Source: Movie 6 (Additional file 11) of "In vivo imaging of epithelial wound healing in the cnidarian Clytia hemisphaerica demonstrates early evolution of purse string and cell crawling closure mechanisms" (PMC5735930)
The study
The authors make small wounds in the outer epithelium of living 2–3-week-old medusae (jellyfish) of the cnidarian Clytia hemisphaerica and film what the cells do. Wounds come from gentle abrasion with a pulled glass pipette or from handling; which was used here is not stated. Animals are relaxed in tricaine and mounted under a cover slip.

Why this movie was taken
It is one of several example wounds used to describe how this epithelium responds to damage. The view is the exumbrella (upper bell surface), a single layer of flat, transparent, roughly hexagonal cells about 50 µm across, over a basement membrane and jelly (mesoglea). Imaging is DIC, with no fluorescent marker; cell outlines and nuclei are visible. No drug treatment is mentioned for this wound. Single panel, no printed clock. The caption gives a frame every 12–13 s and a duration of 15 min; the file contains repeated frames. Scale bar 50 µm.

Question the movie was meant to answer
What happens to the gap over time, and how do the cells at its edge and those farther away behave?

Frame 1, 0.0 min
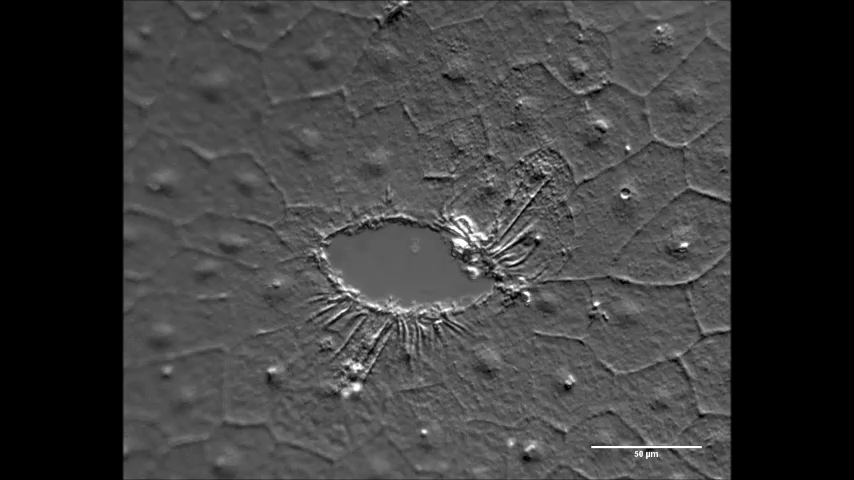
The exumbrellar epithelium is one sheet of very flat cells that seals the bell surface, each cell joined to its neighbours along faint polygonal borders and bulging slightly over its nucleus. Beneath it lie a basement membrane and the acellular mesoglea, so a lost cell exposes matrix directly, with no second cell layer or visible blood cells to help. The experiment asks how this simple sheet restores continuity: by marginal cells crawling over the matrix on lamellipodia, by an actomyosin cable tightening around the edge like a purse string, by more distant cells shifting or spreading, or by some combination.

The sheet is now breached but the wound is well defined. A smooth oval of bare matrix, roughly 80 by 40 µm, is bordered by a thick, finely ruffled cell margin. The ruffles could be early protrusions or crumpled membrane, and one still image cannot separate them. Marginal cells on two sides carry folds running radially to the edge, so the sheet there is under uneven stress, probably from a contracting rim or from the injury itself. Bright, rounded material at one corner is probably remnants of damaged cells. Cells farther away keep polygonal outlines and look intact.

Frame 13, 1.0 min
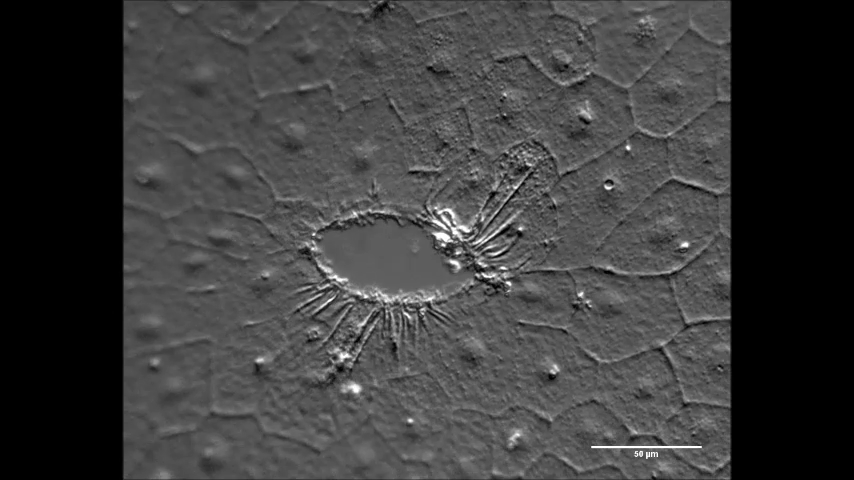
The marginal cells have begun to close the gap, which loses about a fifth of its open area in the first minute and goes from roughly 80 by 38 to 74 by 34 µm. The raised rims of the two long sides come about 3.5 µm closer, while the scalloped fringe between each rim and the bare matrix stays about 5 µm wide. The edge is therefore moving in with the cells behind it, and growth of the fringe is not what narrows the gap. One exception is the corner beside the cell remnants, where a thin, flat strip ahead of the lower rim widens from about 3 to 4-5 µm. That strip is the best candidate for a lamellipodium, though DIC cannot show actin.

The marginal cell bodies travel too: landmarks about 20 µm behind the upper rim and just behind the lower one approach by 2.4 µm beyond the shared drift, and so do cells about 70 µm out on either side. The tracked part of the rim shortens by about 7%. Contraction along the rim would explain this, but traction from protrusions gripping the matrix could also pull cell bodies forward. The radial folds persist, and the bright remnants stay with the margin, so they are probably attached to it.

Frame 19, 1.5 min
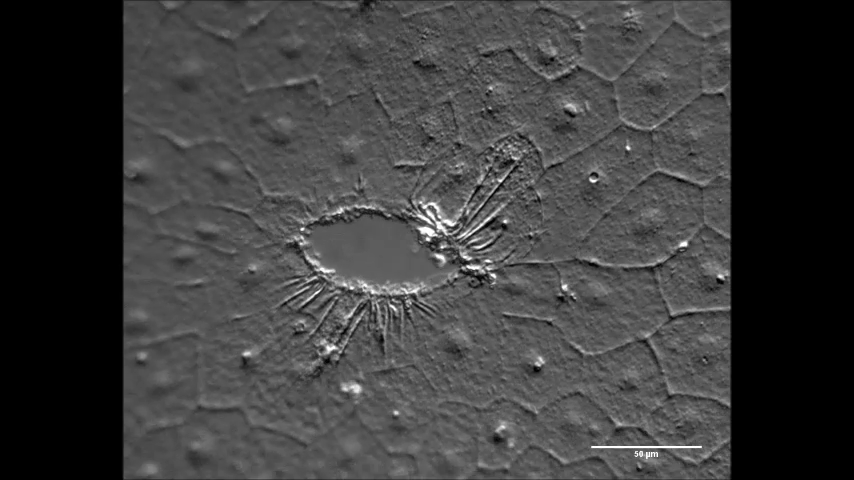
The marginal cells keep closing the gap at nearly the same pace: it loses about a tenth of its open area in half a minute. The raised rims of the long sides come 1.8 µm closer and the two narrow ends about 2 µm closer, beyond the 7 µm drift of the whole sheet. The scalloped fringe stays about 5 µm wide, so the rim is again carried inward with its cells, not extended ahead of them. At the corner beside the cell remnants, the thin flat strip along the lower rim holds its width of about 4 µm. It is probably a lamellipodium, but it is confined to that stretch.

The cells behind the rim come along. Landmarks in marginal cells on opposite sides approach by 1.3 µm, and cells about 70 µm out on either side by 1.2 µm. These steps are small, but they repeat those of the first minute in the same direction. The tracked rim shortens by another 3-4%, as expected if it is contracting, although DIC does not show what pulls it. The bright remnants still move with the margin, supporting their attachment to it. Cells farther away keep their neighbours, so they are probably being drawn along, while most of the shared drift is movement of the animal.

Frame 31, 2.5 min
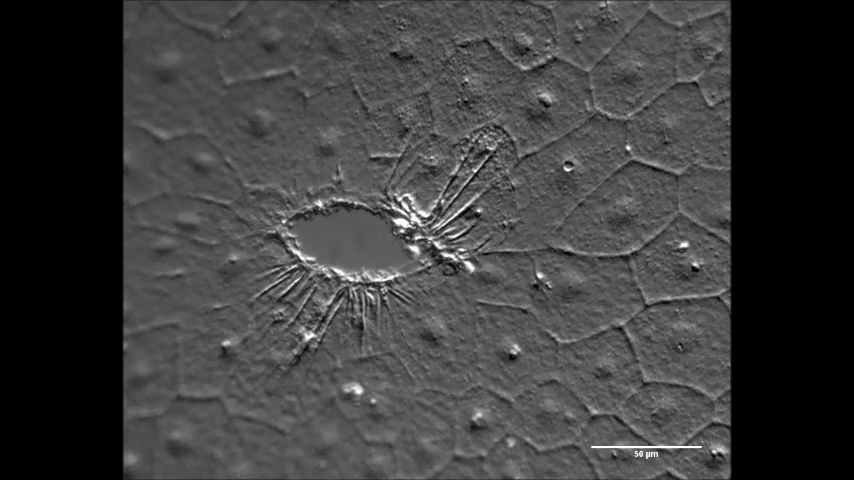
The marginal cells continue to draw the gap closed, and its open area falls by about a sixth in this minute. The raised rims of the long sides approach by about 3 µm, with the fringe ahead of them still 5-6 µm wide, so the cells and their edge move together. At the pointed corner beside the cell remnants, the thin flat strip already lying along the lower rim is still only 4-5 µm wide. It now reaches close to the opposite side because the two margins have come closer, not because it has advanced much. This veil is probably a lamellipodium, and a narrow corner is a favourable place for it to bridge the gap; whether it has joined the cells there is unclear.

Landmarks in marginal cells on opposite sides approach by about 2 µm, and so do cells about 70 µm out on either side, beyond a shared drift of about 12 µm. In the marginal cell above the remnants, a faint new radial fold reaches some 25 µm back from the rim. The tracked rim has shortened by another 7%. Together these suggest rising pull directed at the wound, from a contracting rim, from traction by adhering protrusions, or both.

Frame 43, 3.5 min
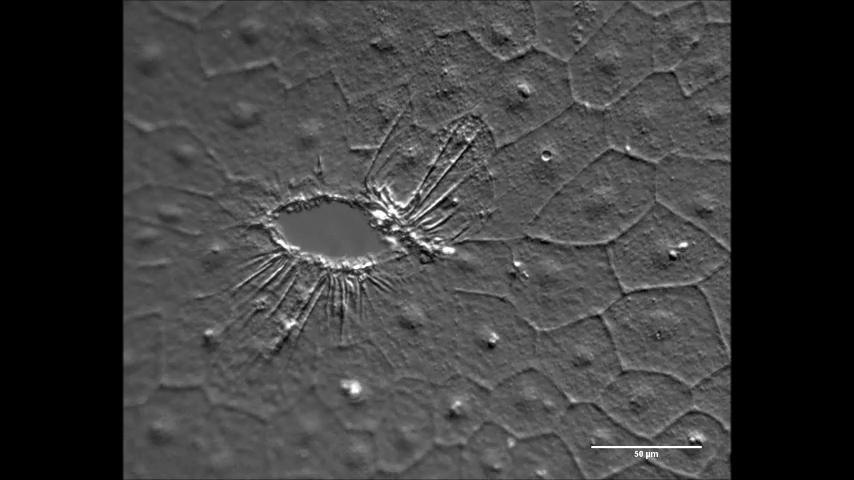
The marginal cells keep closing the gap, which loses about a fifth of its open area this minute. Its raised long sides come 2.9 µm closer and its narrow ends about 3.5 µm, while the fringe ahead of the rim barely changes. At the corner beside the remnants, the thin veil along the lower rim becomes narrower and shorter as the converging margins squeeze out the space it occupied. It does not retract over open matrix, so it may be taken up into a joined margin there, but contact with the opposite cells cannot be confirmed.

Pull on the tissue is becoming more obvious. In the marginal cell above the remnants, the faint fold seen at 2.5 min sharpens and lengthens from about 25 to about 43 µm, so strain now runs farther back from the edge. Contraction at the rim or traction from protrusions could do this, though a small focus shift may contribute. Landmarks in marginal cells on opposite sides approach by about 2.5 µm, and cells about 70 µm out on either side by 2 µm, on top of an 11 µm shared drift. The cells keep their neighbours, so the sheet is probably being drawn in as a unit. The opening stays pointed.

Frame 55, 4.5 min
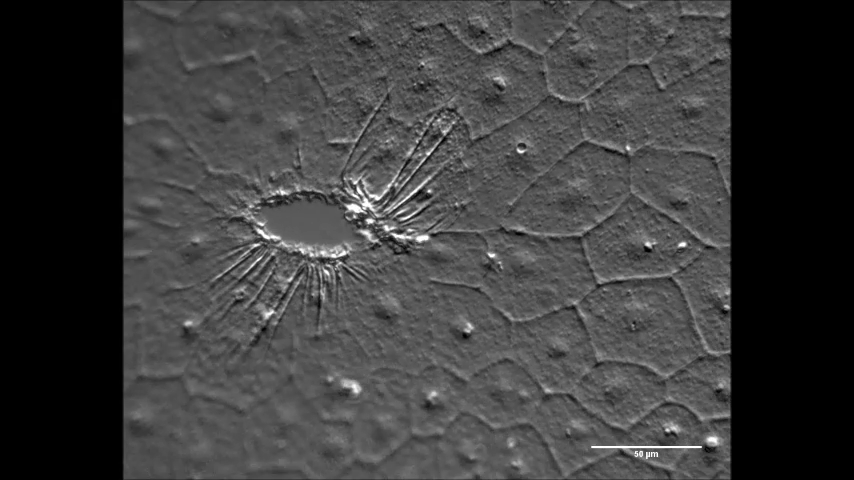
The marginal cells move inward all round the wound, and the gap loses about a quarter of its open area in a minute, going from about 50 by 24 to 43 by 21 µm. The raised long sides come 2.6 µm closer and the narrow ends nearly 4 µm. The fringe facing the matrix along the long sides is still only 5-7 µm wide, much as at the start, so narrowing so far has come mainly from movement of the cells themselves, and little from protrusion ahead of them. The corner beside the remnants fills and becomes blunter as its margins converge.

The tracked rim is now about a quarter shorter than at 0.0 min, and its material looks more bunched, which fits contraction along it. Length and width still shrink nearly in proportion. In the mouse hindbrain neuropore, modelling shows that a purse string alone reduces a gap's aspect ratio, crawling raises it, and the two together maintain it (PMC8126771), so the lens shape here does not exclude a cable. The upper folds lengthen to about 50 µm, showing that stress is increasing as the gap closes. Marginal cell bodies on opposite sides approach by 2.3 µm and cells about 70 µm out by 1.7 µm, so cells beyond the margin are being drawn in too.

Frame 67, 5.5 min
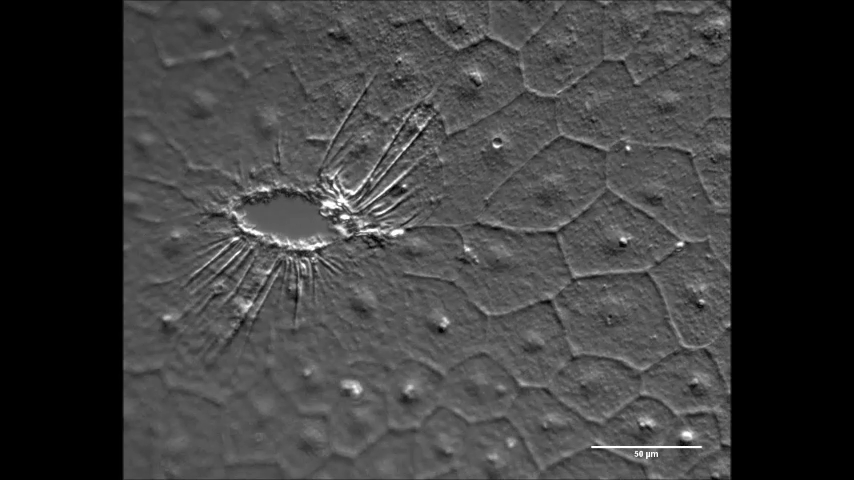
The marginal cells keep closing the gap, a little more slowly. Its open area falls by about a fifth, against a quarter in the previous minute, as it shrinks from about 43 by 21 to 39 by 19 µm. The raised rims of the long sides come 1.8 µm closer, down from 2.6 µm. The fringe widens by about a micrometre along the lower rim but not along the middle of the upper one, so most of the narrowing is still the cells moving in. A weaker contraction, greater resistance from the stretched sheet, or slower crawling could each explain the slowing.

Beside the remnants, the lower margin runs more continuously toward the material across the corner, and the opening tapers there again. Cells may be meeting at that corner, but DIC cannot show whether they have formed junctions.

The radial folds above the wound lengthen slightly, the leftmost to just over 50 µm, so the marginal cells remain under directed pull. Marginal cell bodies on opposite sides approach by 2 µm, and cells about 70 µm out on either side also by about 2 µm, beyond a shared drift of about 11 µm. They keep their neighbours, so they appear to be towed, not to crawl in individually.

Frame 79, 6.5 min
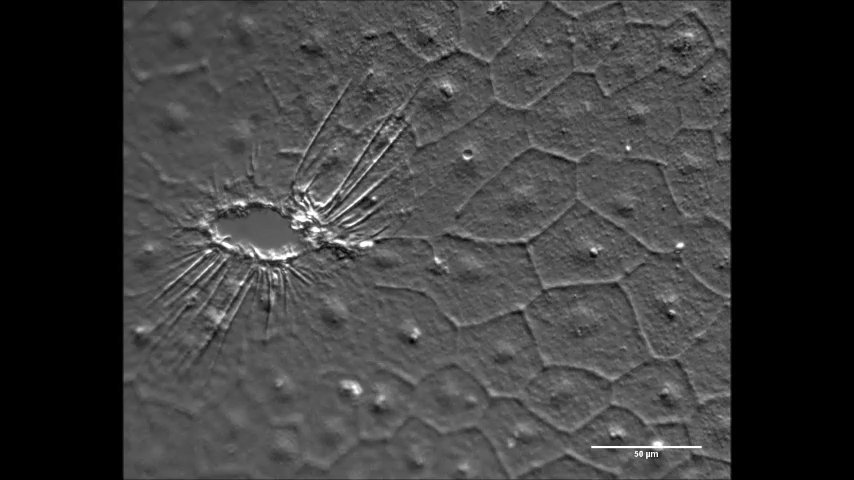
The marginal cells close the gap more slowly again, but it still loses nearly a fifth of its open area, going from about 39 by 19 to 37-38 by 17 µm. Most of the narrowing this minute comes from the rim itself. The raised crests of the long sides approach by only 0.9 µm, while the fringe on the lower rim widens by just over a micrometre, and its scallops resolve into short, slanted ribs reaching toward the bare matrix. These could be lamellipodial ruffles, or surplus rim folded up as the edge shortens; a slight focus change could sharpen either.

The corner beside the remnants neither fills further nor reopens. The upper folds lengthen clearly, the leftmost to about 60 µm and the next to about 75 µm, and the longer one now runs past the far border of its marginal cell. Strain has therefore probably spread into a second-row cell, which would follow if the pull passes through cell junctions.

Cells farther away keep their neighbours through a shared drift of about 14 µm, while those about 70 µm out on either side come about 1.5 µm closer. The tissue is still being drawn inward as the edge slows.

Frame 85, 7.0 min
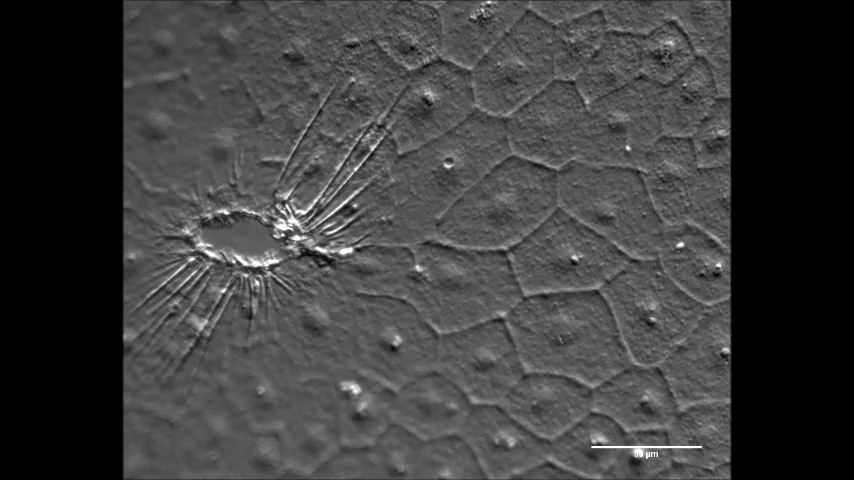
The marginal cells now cover matrix mainly from the upper rim near the narrow end away from the cell remnants. A narrow fringe there becomes a darker, finely ribbed flap that reaches roughly 2-3 µm farther over matrix that was bare at 6.5 min. The raised rims of the long sides approach by only 0.3 µm in this half minute, so this step is chiefly a change of the edge itself. The flap may be a ruffling lamellipodium built by actin assembly, or rim bunching up as the edge shortens; DIC cannot separate them. It lies opposite the lower rim that was ribbed at 6.5 min, so the activity differs between stretches of the margin. Whether the flap adheres or folds back is not yet known.

The gap is now about 35 by 16-17 µm, having lost about a seventh of its open area, with most of the gain at this end, where the two narrow ends come 1.4 µm closer. The corner beside the remnants barely changes. The opening stays pointed and the radial folds keep their reach, so pull on the marginal cells has not relaxed.

More distant cells keep their neighbours through a shared drift of about 9 µm; those 70 µm out on either side come closer by about 0.6 µm, a small step in the same direction as before.

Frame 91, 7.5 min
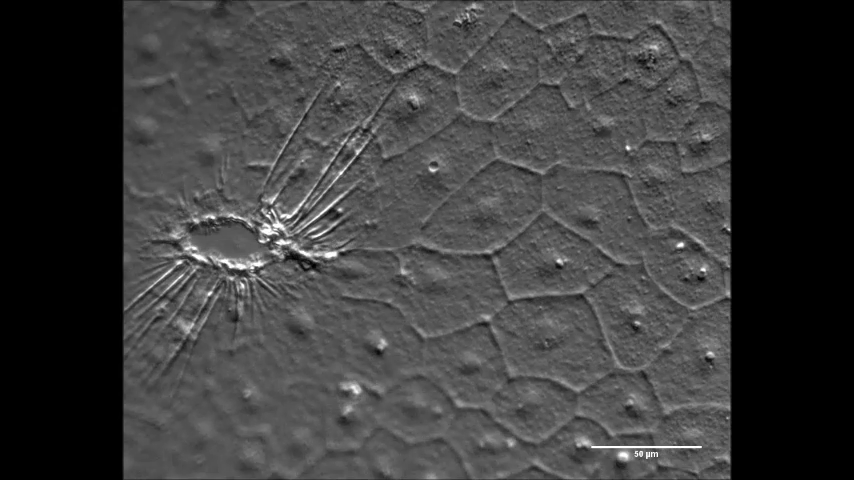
The marginal cells resume moving inward, and the gap loses nearly a fifth of its open area in half a minute, shrinking to about 33 by 15-16 µm. The raised rims of the long sides come 1.1 µm closer and the narrow ends 1.3 µm. The ribbed flap on the upper rim, at the end away from the cell remnants, is still present but looks shallower and less sharply ribbed, with no further advance. It may have partly folded back or flattened against the matrix. The gap therefore narrows while the most protrusion-like part of the edge pauses, which points to movement of the cell bodies as the cause of this step.

The corner beside the remnants neither fills nor reopens. The longest upper fold lengthens slightly, to about 80 µm, well past the far border of its marginal cell, so strain is still spreading outward. Marginal cell bodies on opposite sides approach by 0.8 µm and cells about 70 µm out by 0.6 µm, within a shared shift of about 7 µm. Each step is near the measurement limit, but the direction has been the same since the start. Rim contraction or traction on the matrix could supply the pull.

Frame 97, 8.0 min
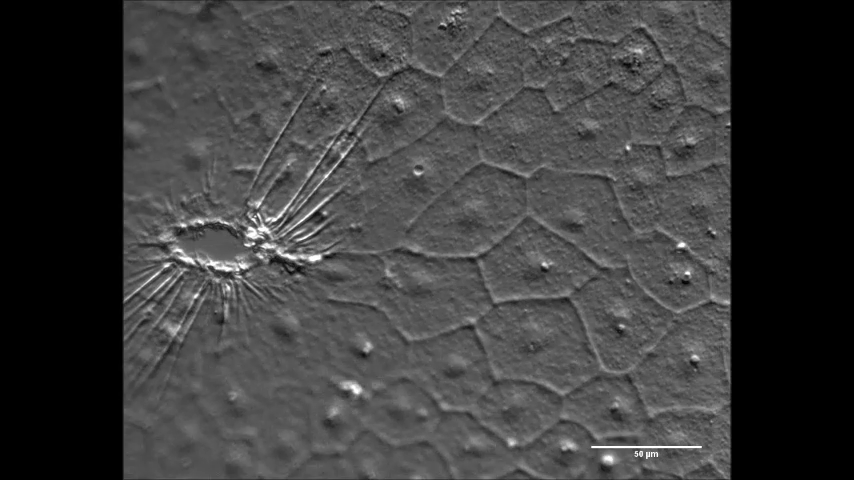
The marginal cells keep moving in, and the gap narrows from about 15-16 to 14-15 µm and shortens by 1-2 µm. The raised rims of the long sides come 1.1 µm closer, which accounts for the narrowing. The fringe along the middle of the upper rim is no wider than before, so the darker look of that rim is not evidence that protrusion has spread along it; bunching, tilt or focus could darken it. The ribbed flap at the end away from the cell remnants remains, so it has not folded back completely.

The tracked rim is now nearly 40% shorter than at 0.0 min, and its scallops are more crowded, as expected if the same margin is packed around a smaller opening. A contracting cable would do that actively, while crawling cells would crowd it passively, so crowding alone does not decide between them.

The corner beside the remnants stays as it was, and the long upper folds keep their reach into second-row territory, so the pull persists. Marginal cell bodies approach by 1 µm and cells about 70 µm out on either side by 0.9 µm, beyond a shared drift of about 7 µm, without changing neighbours.

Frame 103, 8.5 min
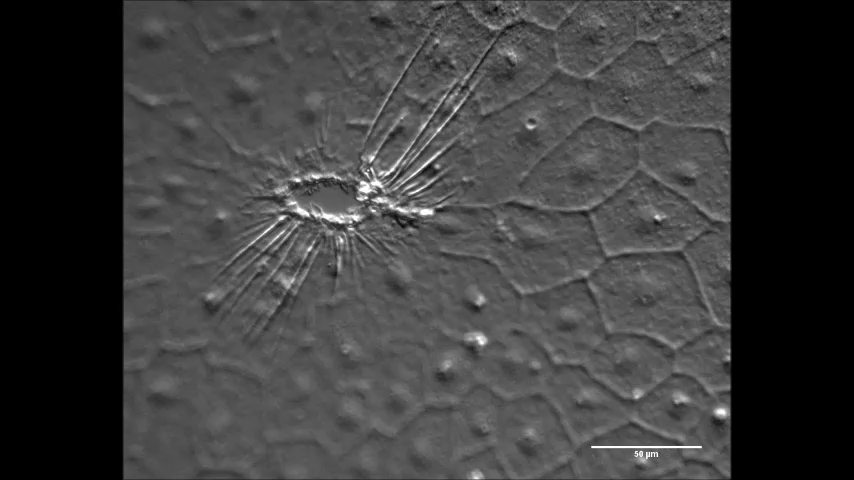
The marginal cells gain a little more ground from both sides. The gap goes from about 33 by 14-15 to 30 by 13 µm, and the raised rims of the long sides come 1.2 µm closer. At the end away from the cell remnants, the dark ribbed flap of the upper rim reaches slightly deeper over the bare matrix, with small spikes on the lower rim facing it. Short protrusions or bunched rim could make these, and they add to the inward movement of the cells.

The abrupt shift of about 55 µm is recentring of the view: the bright particle that stayed still while the sheet drifted jumps by a similar distance. It brings the far side into sight. The lower folds fade about 50 µm from the rim, roughly one cell width, although that side is out of focus. The two longest upper folds now run about 70 and 85-90 µm. The longer crosses the far border of its marginal cell and approaches the next border, so visible strain reaches into a second-row cell, probably through cell junctions. Marginal cell bodies approach by 1 µm and cells about 70 µm out by about 0.6 µm, keeping their neighbours, and the opening remains pointed.

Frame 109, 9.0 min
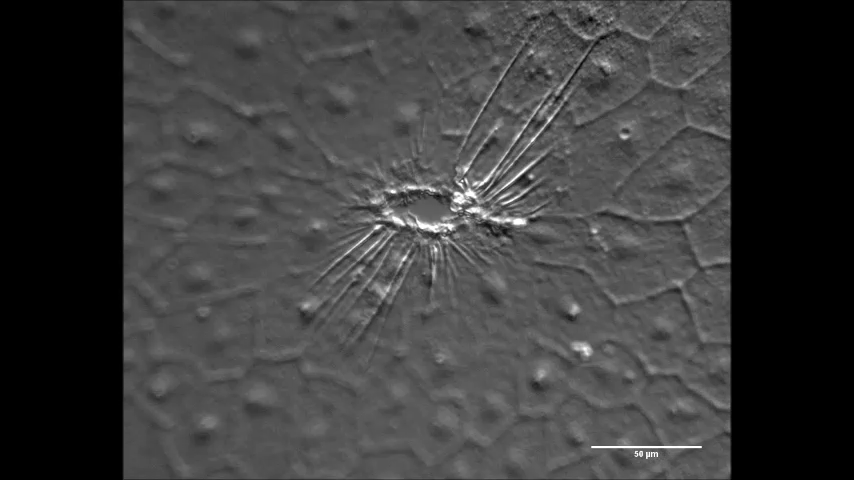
The marginal cells are closing off the narrow end of the wound away from the cell remnants. There the dark flap from the upper rim and the small spike on the lower rim nearly meet, and the space between them halves, from about 6 to 3 µm. The raised rims come 1.2 µm closer over the same half minute, so the pinch reflects both converging cells and small protrusions or folds on their edges. Beyond it the corner looks faintly textured, so a thin lamellipodium or the crumpled edges themselves may have started to cover the matrix. Clearly bare matrix shrinks from about 29 by 13 to 20 by 12 µm, or perhaps 26 µm long if the textured corner is still open. The two sides have not clearly met.

Narrow ends are where facing margins have least distance to cross, so the gap can shut from its ends whether cells crawl or a rim contracts. The corner beside the remnants barely changes, and the radial folds persist.

The cells farther away still move with the margin: those about 70 µm out on either side come about 1 µm closer. The shared shift of about 43 µm is again mostly recentring, since the stationary particle jumps with it.

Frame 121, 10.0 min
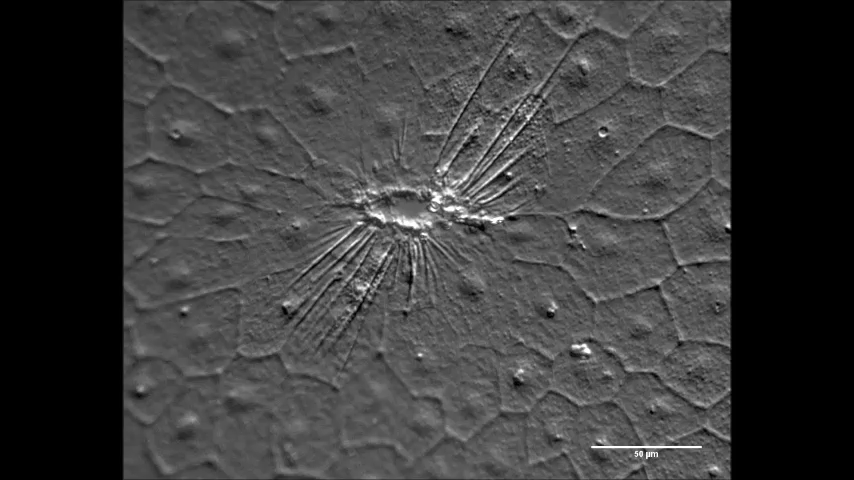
The marginal cells make a further gain: clearly bare matrix goes from about 20 by 12 to 17 by 9-10 µm. The rim leaves focus mid-interval and returns at a slightly different level, but the raised rims of the long sides are 2.3 µm closer afterward, so the narrowing is real. At the narrow end away from the cell remnants, the textured corner has not reopened. A thin lamellipodium or the folded edges of the facing cells may cover it, and they have not clearly joined.

When the surrounding cells are sharp, the rim and upper folds blur, so the wounded patch probably lies at a different height, as expected if pulled marginal cells buckle, with some contribution from bell curvature. In better focus, the lower folds run 60-65 µm, ending near the marginal cells' far borders, so the 50 µm fade at 8.5 min was partly optical. The longest upper folds reach over 90 µm and cross into second-row cells. Visible strain is therefore not confined to the margin on that side.

Marginal cell bodies on opposite sides approach by 2 µm and cells about 70 µm out by 1.7 µm, beyond a shared drift of about 9 µm. They remain intact polygons drawn toward the wound.

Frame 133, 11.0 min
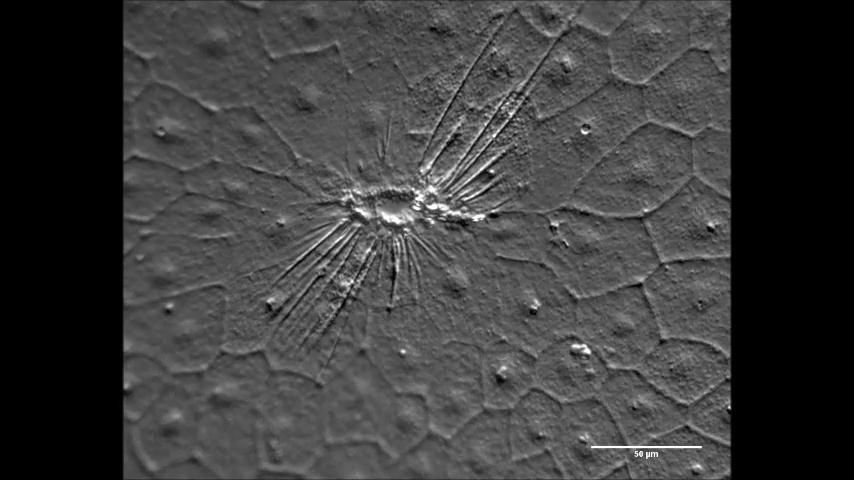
The marginal cells are still closing over the matrix, but slowly: the clearly bare area shrinks from about 17 by 9 to 14-15 by 8 µm. The raised rims of the long sides come 1.7 µm closer, while the fringe on each stays about as wide as before, so the cells' own convergence explains this step. The upper rim remains dark and ribbed along most of the opening. The textured corner away from the cell remnants stays covered beyond a fine boundary with bare matrix. That boundary could be the edge of a thin adherent lamellipodium or a crease where the facing margins press together; its persistence shows only that the cover is stable.

The remaining opening also shortens, by 2-3 µm. The radial folds keep their reach, with the longest upper ones extending over 90 µm, so strong pull on the marginal cells and their neighbours persists.

Marginal cell bodies on opposite sides approach by 1.5 µm, and cells about 70 µm out on either side by 1.2 µm, beyond a shared drift of about 8 µm. Tissue movement has slowed compared with the first minutes, as expected if stretched cells increasingly resist the pull or if contraction weakens.

